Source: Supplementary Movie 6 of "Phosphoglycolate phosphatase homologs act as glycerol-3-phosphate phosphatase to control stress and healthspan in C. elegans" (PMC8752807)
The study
The authors delete or overexpress worm genes for PGPH, enzymes related to a mammalian phosphatase that turns glycerol-3-phosphate into glycerol, and test effects on metabolism, stress responses and ageing, with normal or excess glucose.

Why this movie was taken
It is a representative recording from the locomotion assays run alongside the lifespan and glucose toxicity assays. It shows a day 9 animal of transgenic line pgph-2 oe1, one of three lines overexpressing pgph-2, on an agar plate with 2% glucose. Companion movies show control animals and the other two lines, with and without added glucose. Single greyscale view; no fluorescent marker is shown. Worms were filmed with a worm-tracking system at days 3, 5, 7 and 9, for 30 s according to the methods; software then computed body bends per second, speed and peristaltic speed. No clock or scale bar is visible in the supplied frames; the exact frame interval is not stated.

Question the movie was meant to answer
How does a day 9 pgph-2 overexpressing worm move on a 2% glucose plate?

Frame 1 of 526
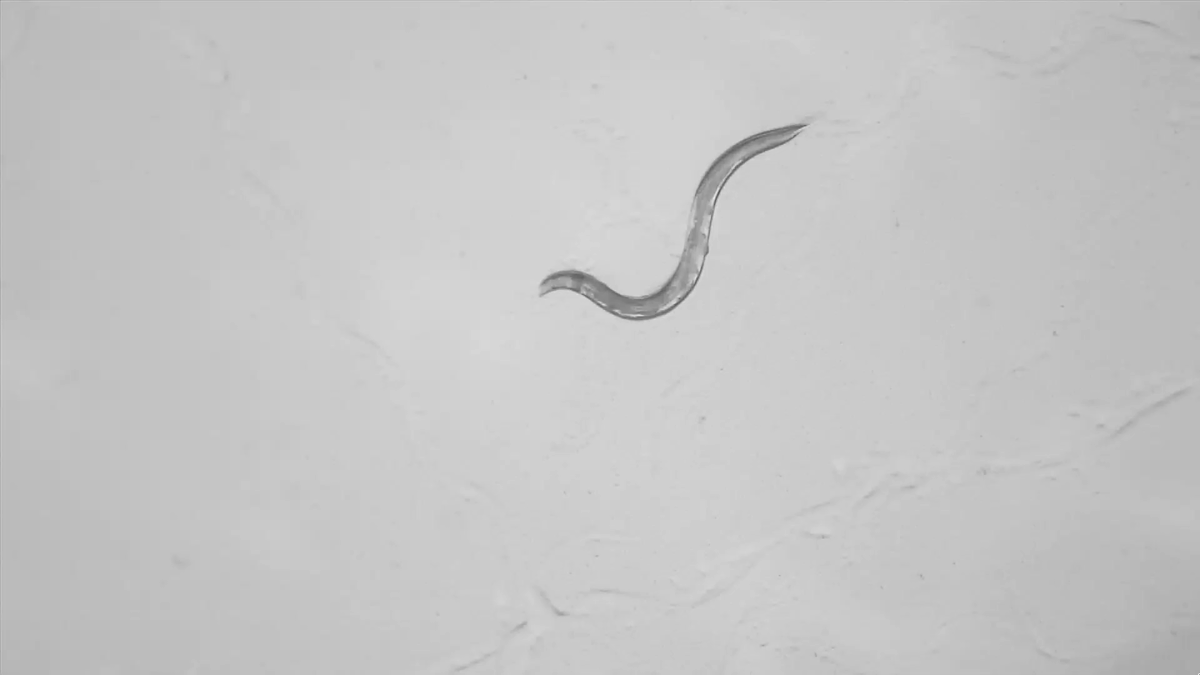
This adult *C. elegans* crawls by passing alternating dorsal and ventral bends along its body. Four longitudinal bands of body-wall muscle bend a pressurised, cuticle-covered tube. In the known circuit, cholinergic motor neurons contract one side while GABAergic neurons relax the other, and proprioceptive coupling carries each bend backward for forward crawling, or forward for reversal. Crawling therefore tests muscle, neurons and energy supply together, and all three decline with age.

The experiment asks how this holds up at day 9 on 2% glucose when *pgph-2* is overexpressed. Glucose feeds glycolysis and, through it, glycerol-3-phosphate, a precursor for fat synthesis. Extra phosphatase should divert some of that to glycerol, which could relieve glucose overload; the movie shows only the behaviour.

The animal holds a smooth S-shaped posture with opposing bends at the head, anterior body and tail half, so its muscles are still producing a coordinated pattern. The blunt end is probably the head and the finely tapered end the tail. A small mid-body bump is probably the vulva; it would mark the ventral side, making the deep anterior bend dorsal. The body looks slender and intact, darkened mostly by the intestine. One posture cannot show speed, direction or bending rate.

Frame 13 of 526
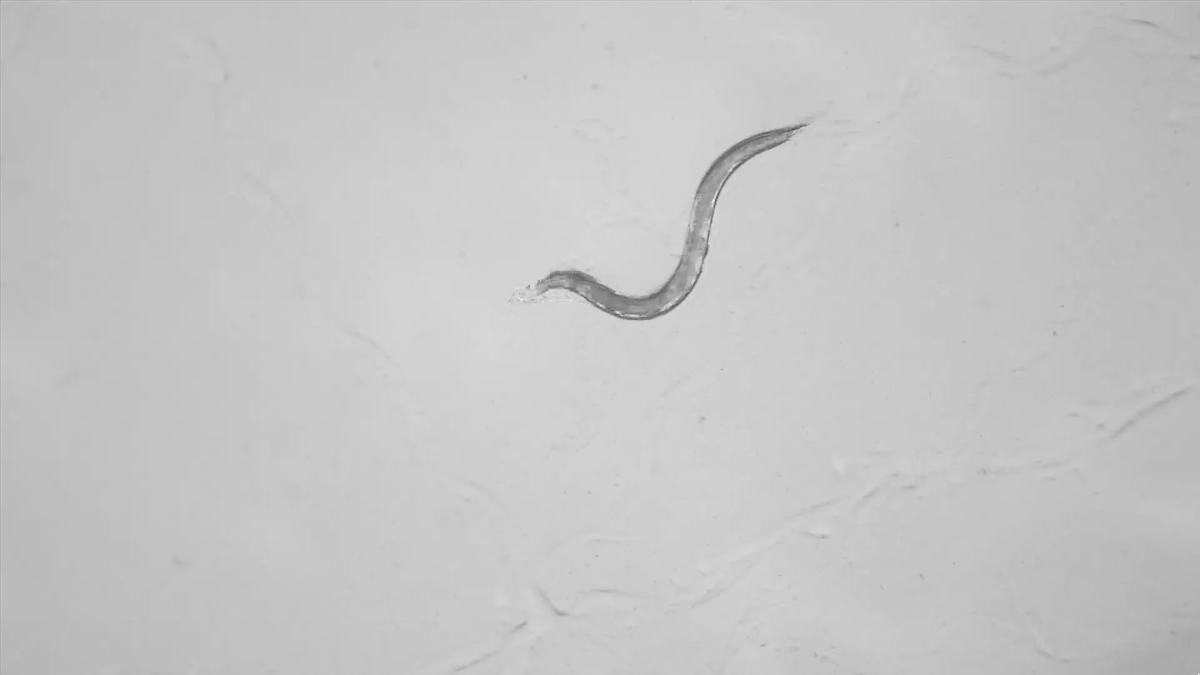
The worm has probably begun a small forward advance, but this interval does not establish it. Just ahead of the blunt end, a faint speckled trace appears by frame 5 and persists, broken up but reaching barely further by frame 13. The dark patches in the front of the body and the edges at the tail and mid-body bump also change slightly, while the S-shaped outline stays put. Video compression probably explains this: it can hold an old outline in place while only partly drawing a moved head, so the apparent stillness is not reliable evidence of paralysis.

If the trace is the head, the blunt end is leading, which supports the earlier head assignment. Forward crawling would then rest on B-type motor neurons, with each segment bending into the path of the one ahead. Fluid or bacteria at the mouth remain possible. No new bend is visible travelling along the body, so bending rate and any glucose or *pgph-2* effect cannot be judged yet.

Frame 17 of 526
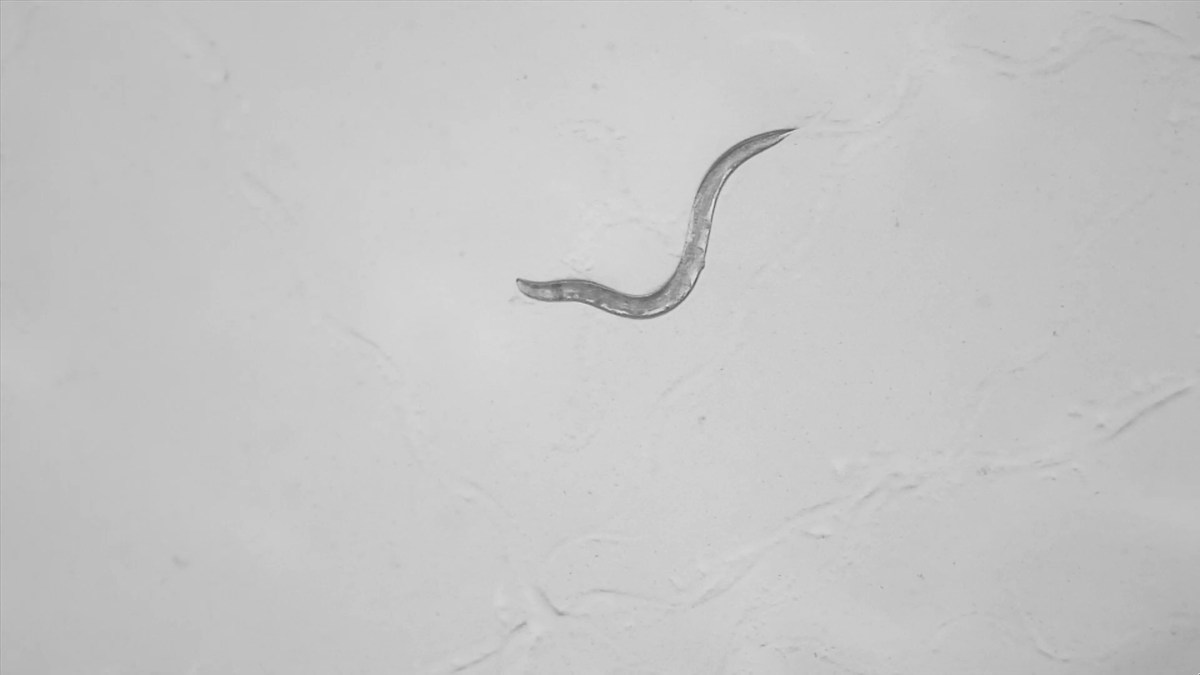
The worm is crawling forward, so the earlier faint trace was mostly its advancing head rather than fluid or bacteria. The vulval bump and tail tip have both moved headward along the body's path, while the deep dorsal bend stays in nearly the same place on the agar. The body is therefore sliding through its own bend, which moves tailward relative to the tissues. This is the expected pattern when B-type motor neurons and proprioceptive coupling pass a bend backward, and the surface resists sideways slip.

The head's earlier ventral curl has largely straightened, and the nose now turns slightly dorsally, probably starting the next bend. A pale front segment ending in a dark band, probably the pharynx near its junction with the intestine, strengthens the head assignment.

Muscle and neurons remain coordinated at day 9. The abrupt redraw reflects compression, so it cannot give the speed, and one worm cannot isolate *pgph-2*'s effect.

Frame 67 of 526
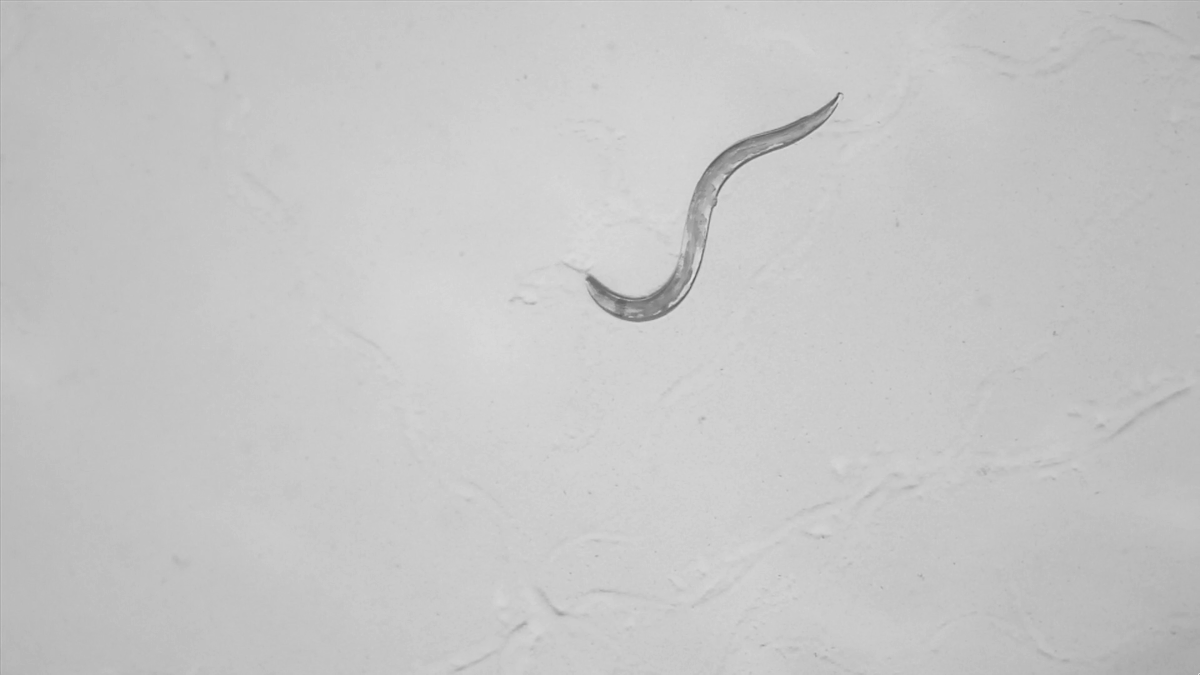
The worm has stopped its short advance and reversed. Until about frame 31 its head swings dorsally while the vulva and tail barely shift, so the dorsal nose turn I read as the next bend was exploratory head movement that did not travel back. From about frame 35 the tail leads, slowly at first while the head swings ventrally, then faster from about frame 43. The body backs up by about a sixth of its length by frame 67: the vulva slides tailward out of the deep dorsal bend, the head is drawn into it, and the tail tip turns dorsally to begin a new bend. The deep bend holds its place on the agar, so it passes headward relative to the tissues.

In the known circuit, AVA and other backward command interneurons drive A-type motor neurons, displacing B-type activity. That switch probably happened here, spontaneously or after an unseen cue to the head; its start alongside the ventral head swing shows timing, not cause. The smooth change of direction argues that this day 9 animal keeps usable backward as well as forward circuitry; how glucose or *pgph-2* affects it needs the controls.

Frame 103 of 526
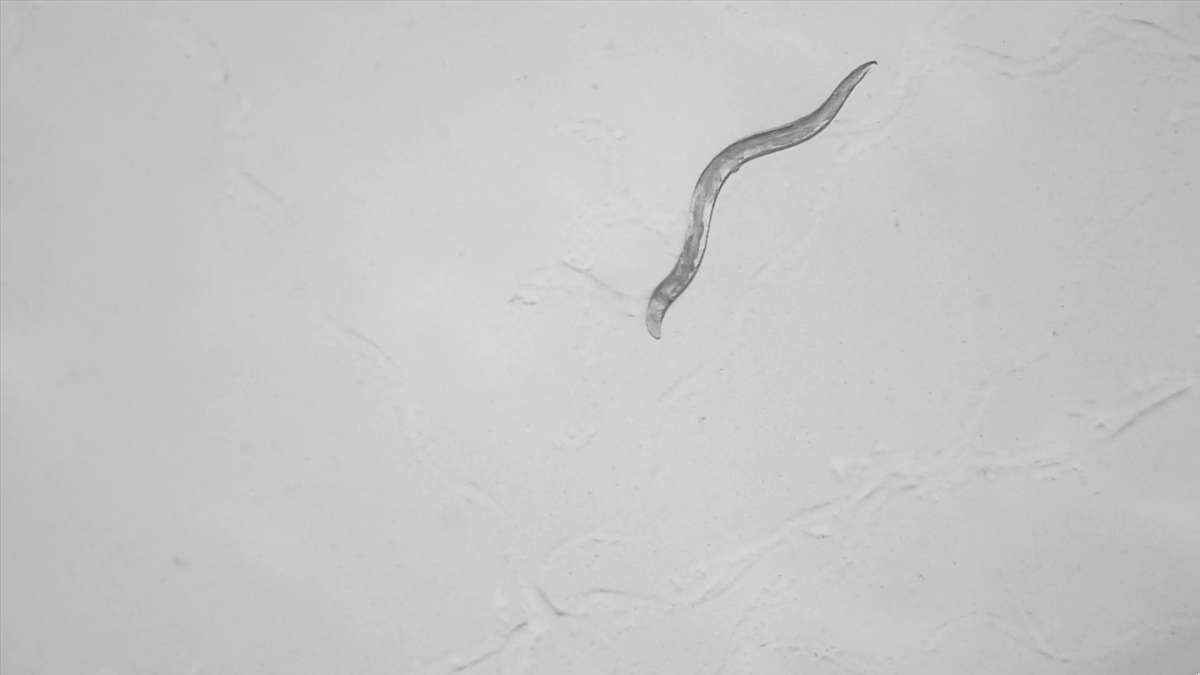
The worm continues backing up, then ends the reversal and re-aims its head. Until about frame 91 the vulva and tail slide tailward, and the head is drawn through the deep dorsal bend, which runs out at the nose. Meanwhile, the tail completes the dorsal bend it had started and its tip turns ventrally, so alternating bends are entering from the tail, as expected when A-type motor neurons drive crawling.

From about frame 91 to 103 the vulva and tail stay almost still, while the head straightens and swings into a ventral bend. Backward drive has probably fallen, leaving head and neck muscles to act separately. In other work, reversals often end in ventrally biased turns involving SMDV and RIV motor neurons; this could be such a turn beginning, or simply another exploratory swing. The whole reversal covered only a fraction of a body length, so pauses and direction changes will lower net travel even though the motor pattern works.

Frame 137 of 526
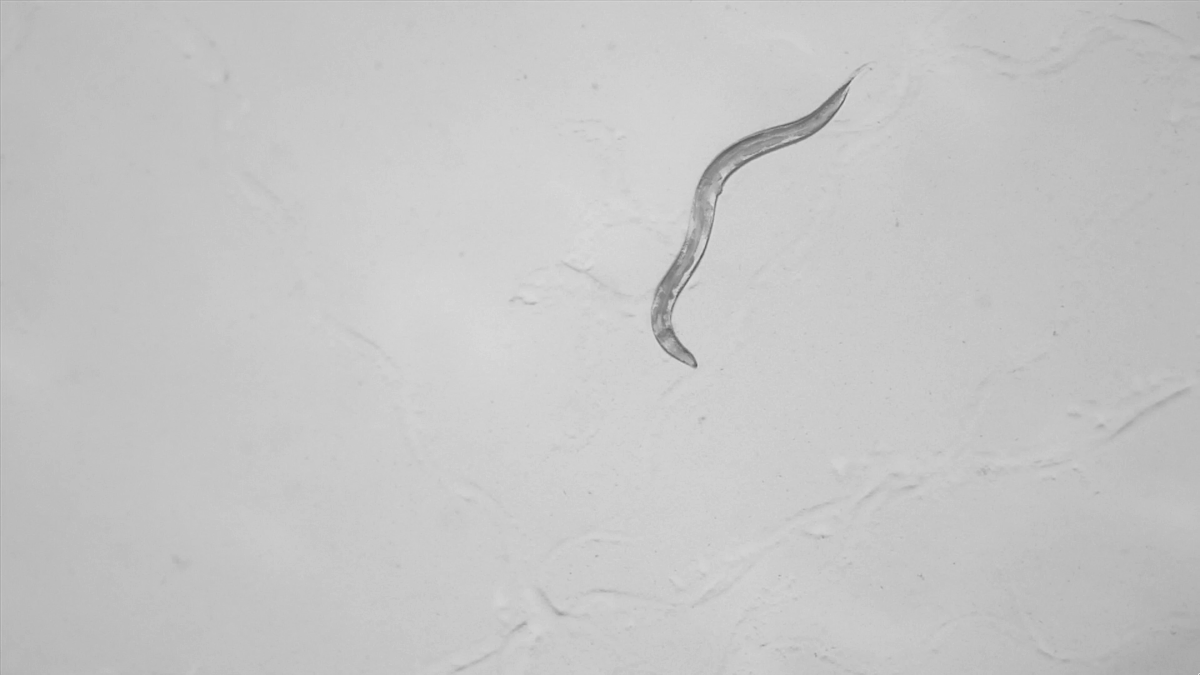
The worm leaves its reversal and resumes forward crawling in two steps. It advances about 3% of a body length to about frame 112, nearly idles until about frame 130, then covers about as much again by frame 137 as the tail is drawn along the path behind it. The faint double line left where the tail tip lay stays put as the body moves away, so it is probably a groove in the agar.

The ventral head bend deepens until about frame 109. During the idle phase the nose relaxes, straightens and briefly points dorsally near frame 125, then swings ventrally again from about frame 132. Just behind the pharynx, however, the ventral bend never disappears and keeps nearly the same place on the agar throughout. As the body slides forward, that bend comes to lie in the anterior intestine region. The ventral swing at the end of the reversal was therefore a shallow re-aiming turn that supplies the first bend of the new forward wave, and only the later dorsal nose flick looks exploratory.

B-type motor neurons have probably regained control from A-type neurons, perhaps through AVB. The nose keeps moving while body propulsion nearly idles, so the hesitation probably reflects weak or intermittent forward drive rather than immobile muscle; age, glucose or ordinary behavioural pausing could each contribute.

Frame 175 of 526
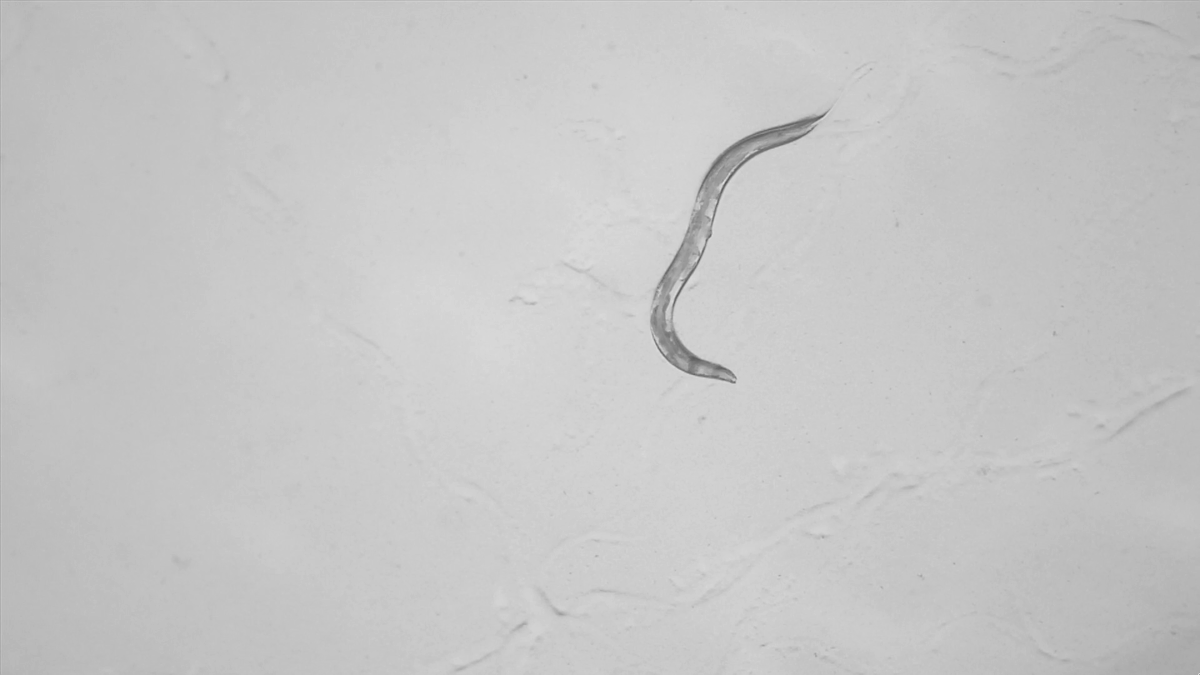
The worm is now sustaining forward crawling, with the bend that began at the head becoming a full body wave. The ventral bend stays nearly fixed on the agar while the body slides through it, so its peak shifts from just behind the pharynx into the anterior intestine region. The mid-body ventral bend similarly passes from the vulva to tissue behind it. This supports renewed B-type motor neuron drive, with each segment bending after the one ahead.

The vulva advances steadily to about frame 156, slows until about 169, then speeds up, for roughly a tenth of a body length overall. The head extends first, swings ventrally by frame 162 as propulsion slows, then loses some curl at the nose by 175. That relaxation could begin a dorsal bend, but an earlier one proved exploratory.

The bends travel cleanly, so the slow progress probably reflects slow, uneven drive rather than lost coordination. The faint track behind the tail stays in place as the body leaves it, as a crawling groove would.

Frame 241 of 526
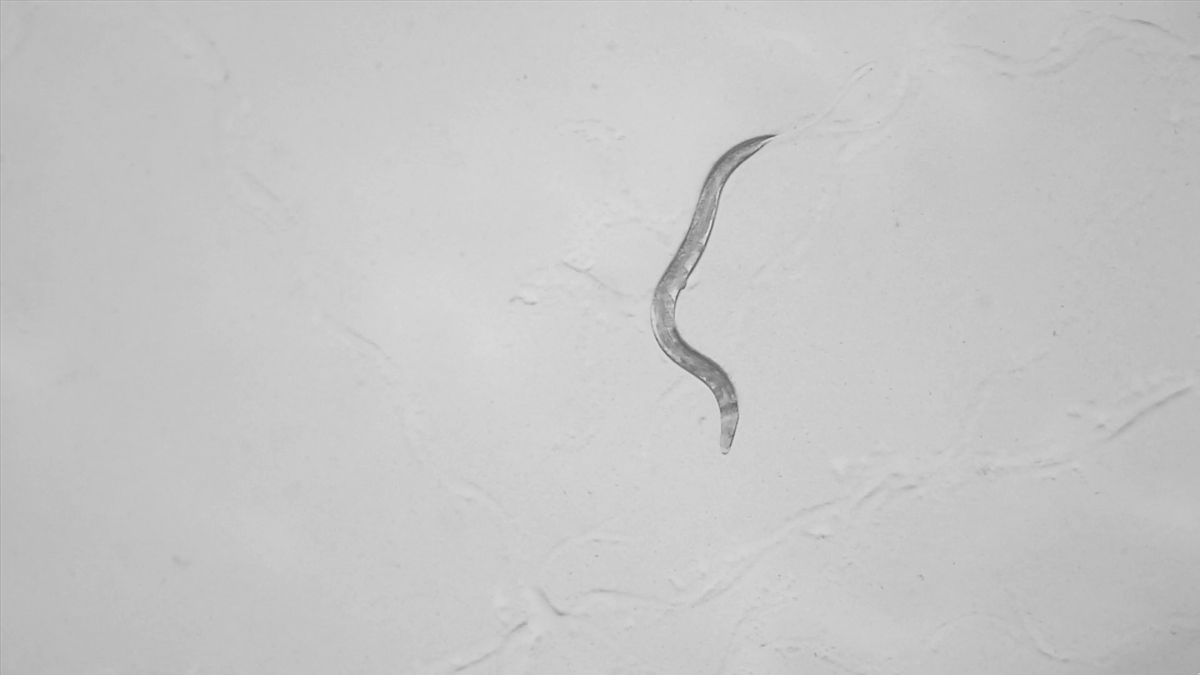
The worm now turns the head relaxation seen last time into a true dorsal bend and keeps crawling forward. The nose turns dorsally between frames 180 and 186. As the head advances, that curve deepens and reaches tissue behind the pharynx by frame 241, so unlike the earlier exploratory nose turns it joins the body wave. The older ventral bend holds its place on the agar while tissue slides through it, its peak now just ahead of the vulva. Dorsal and ventral B-type motor neurons are probably alternating normally, with proprioception relaying each bend tailward.

The body advances about a seventh of its length with no reversal, slowing from about frame 187 and almost stopping near 196–202 before it picks up again. Its pace per frame is about a third lower than over the previous interval, so forward drive has become weaker while bending continues. The head's move from ventral to dorsal took roughly 65 frames, perhaps 4 s if the clip spans 30 s, which suggests slow bending with coordination preserved.

The track behind the tail follows the path just vacated, as a crawling groove should.

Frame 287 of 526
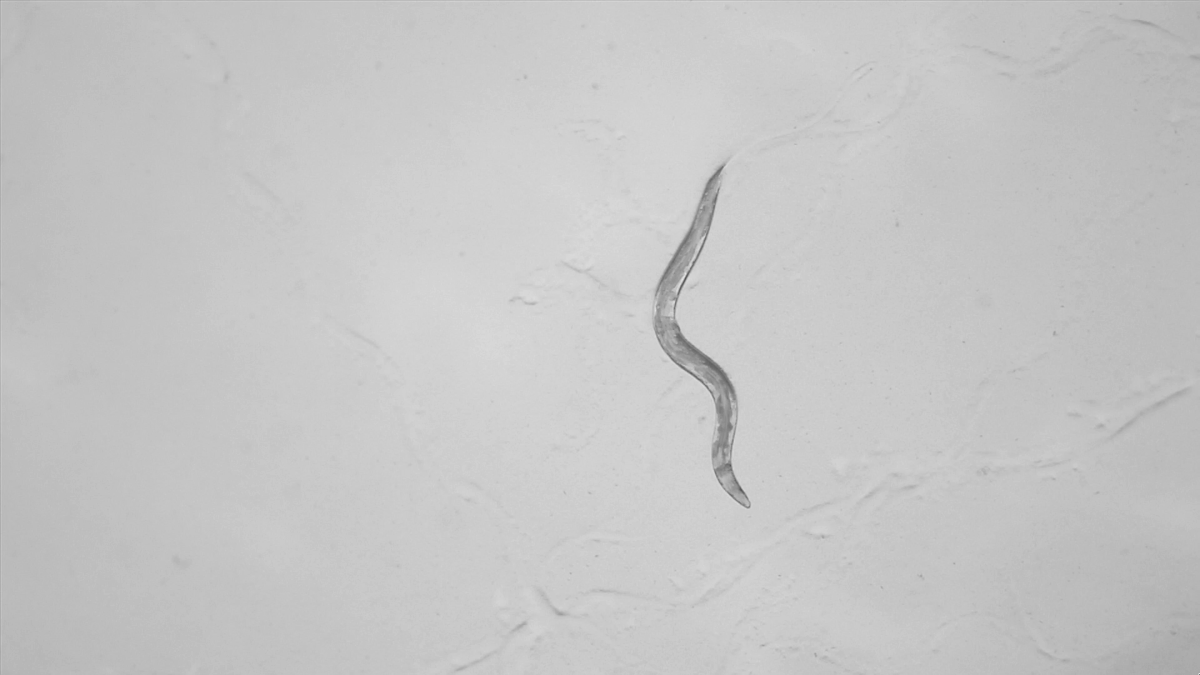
The worm switches its head from the dorsal to the ventral half of the bending cycle while still crawling forward. The nose tightens dorsally to about frame 264, straightens by 272 and points ventrally from about 276, with the new ventral bend centred near the pharynx–intestine junction. Head motor neurons such as SMD and RMD probably drive this alternation. Unlike the earlier exploratory nose turns, it accompanies steady propulsion, though the new bend has not yet travelled.

The older bends pass tailward relative to the tissues: the dorsal bend now lies in the anterior intestine region, and the mid-body ventral bend has reached the vulva. The tail slides out of its own ventral curve, exposing a track along that path, which strengthens the groove reading.

The body advances roughly a seventh of its length. Its pace per frame is about half again that of the previous interval, and it is fastest from about frame 271 as the head crosses to the ventral side, so forward drive has recovered. About 90 frames separate the starts of the dorsal and ventral head turns, perhaps 5 s if the clip spans 30 s. That is slow beside typical young adults in other work, but age, glucose and *pgph-2* cannot be separated here.

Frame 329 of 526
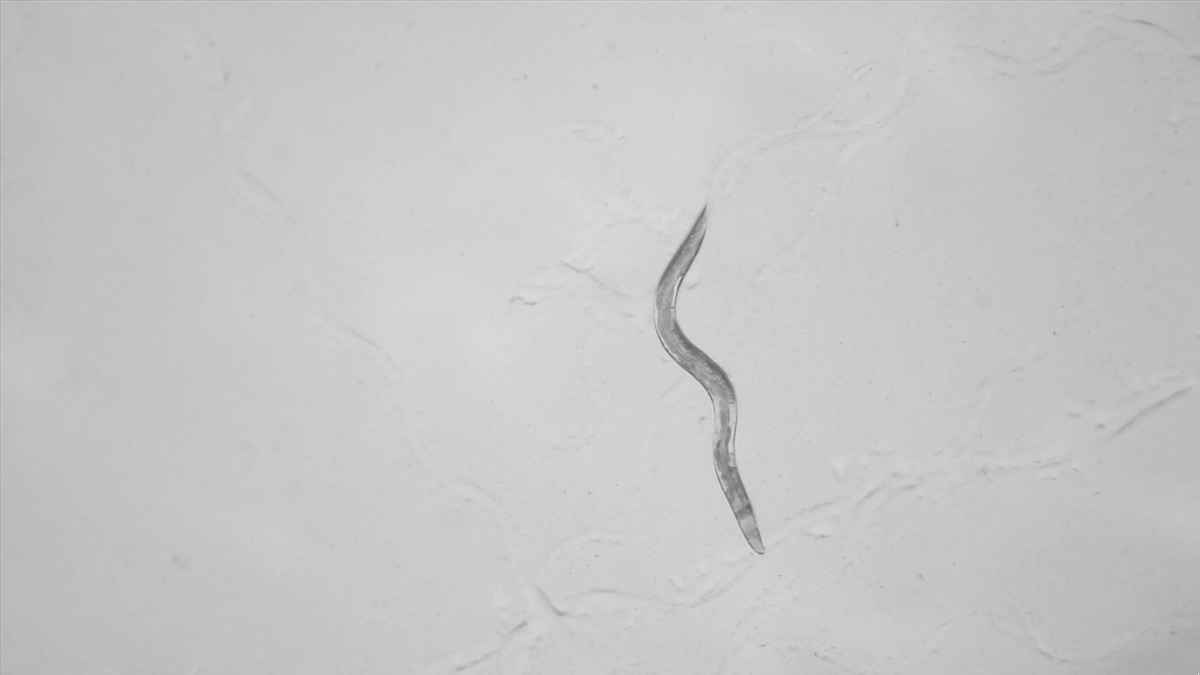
The worm keeps crawling forward, and the ventral bend that began at its head now joins the body wave. That bend stays nearly fixed on the agar while tissue slides through it. The pharynx–intestine junction has moved beyond it, leaving its peak in the anterior intestine, as expected if ventral B-type motor neurons are relaying the bend tailward. The bend is shallow, but the older dorsal and ventral bends also hold their places.

On top of this wave the nose moves faster: it deflects dorsally at frame 294, returns ventrally by 301, turns dorsally again around 315–322 and straightens by 329. Neither dorsal turn spreads behind the pharynx, so these are probably exploratory foraging movements, which RMD neurons help drive in other work.

The tail advances about a ninth of a body length, at much the same average pace, slowing slightly during the second dorsal turn. The nose now nears an old track in the agar, with no visible reversal or turn along it yet.

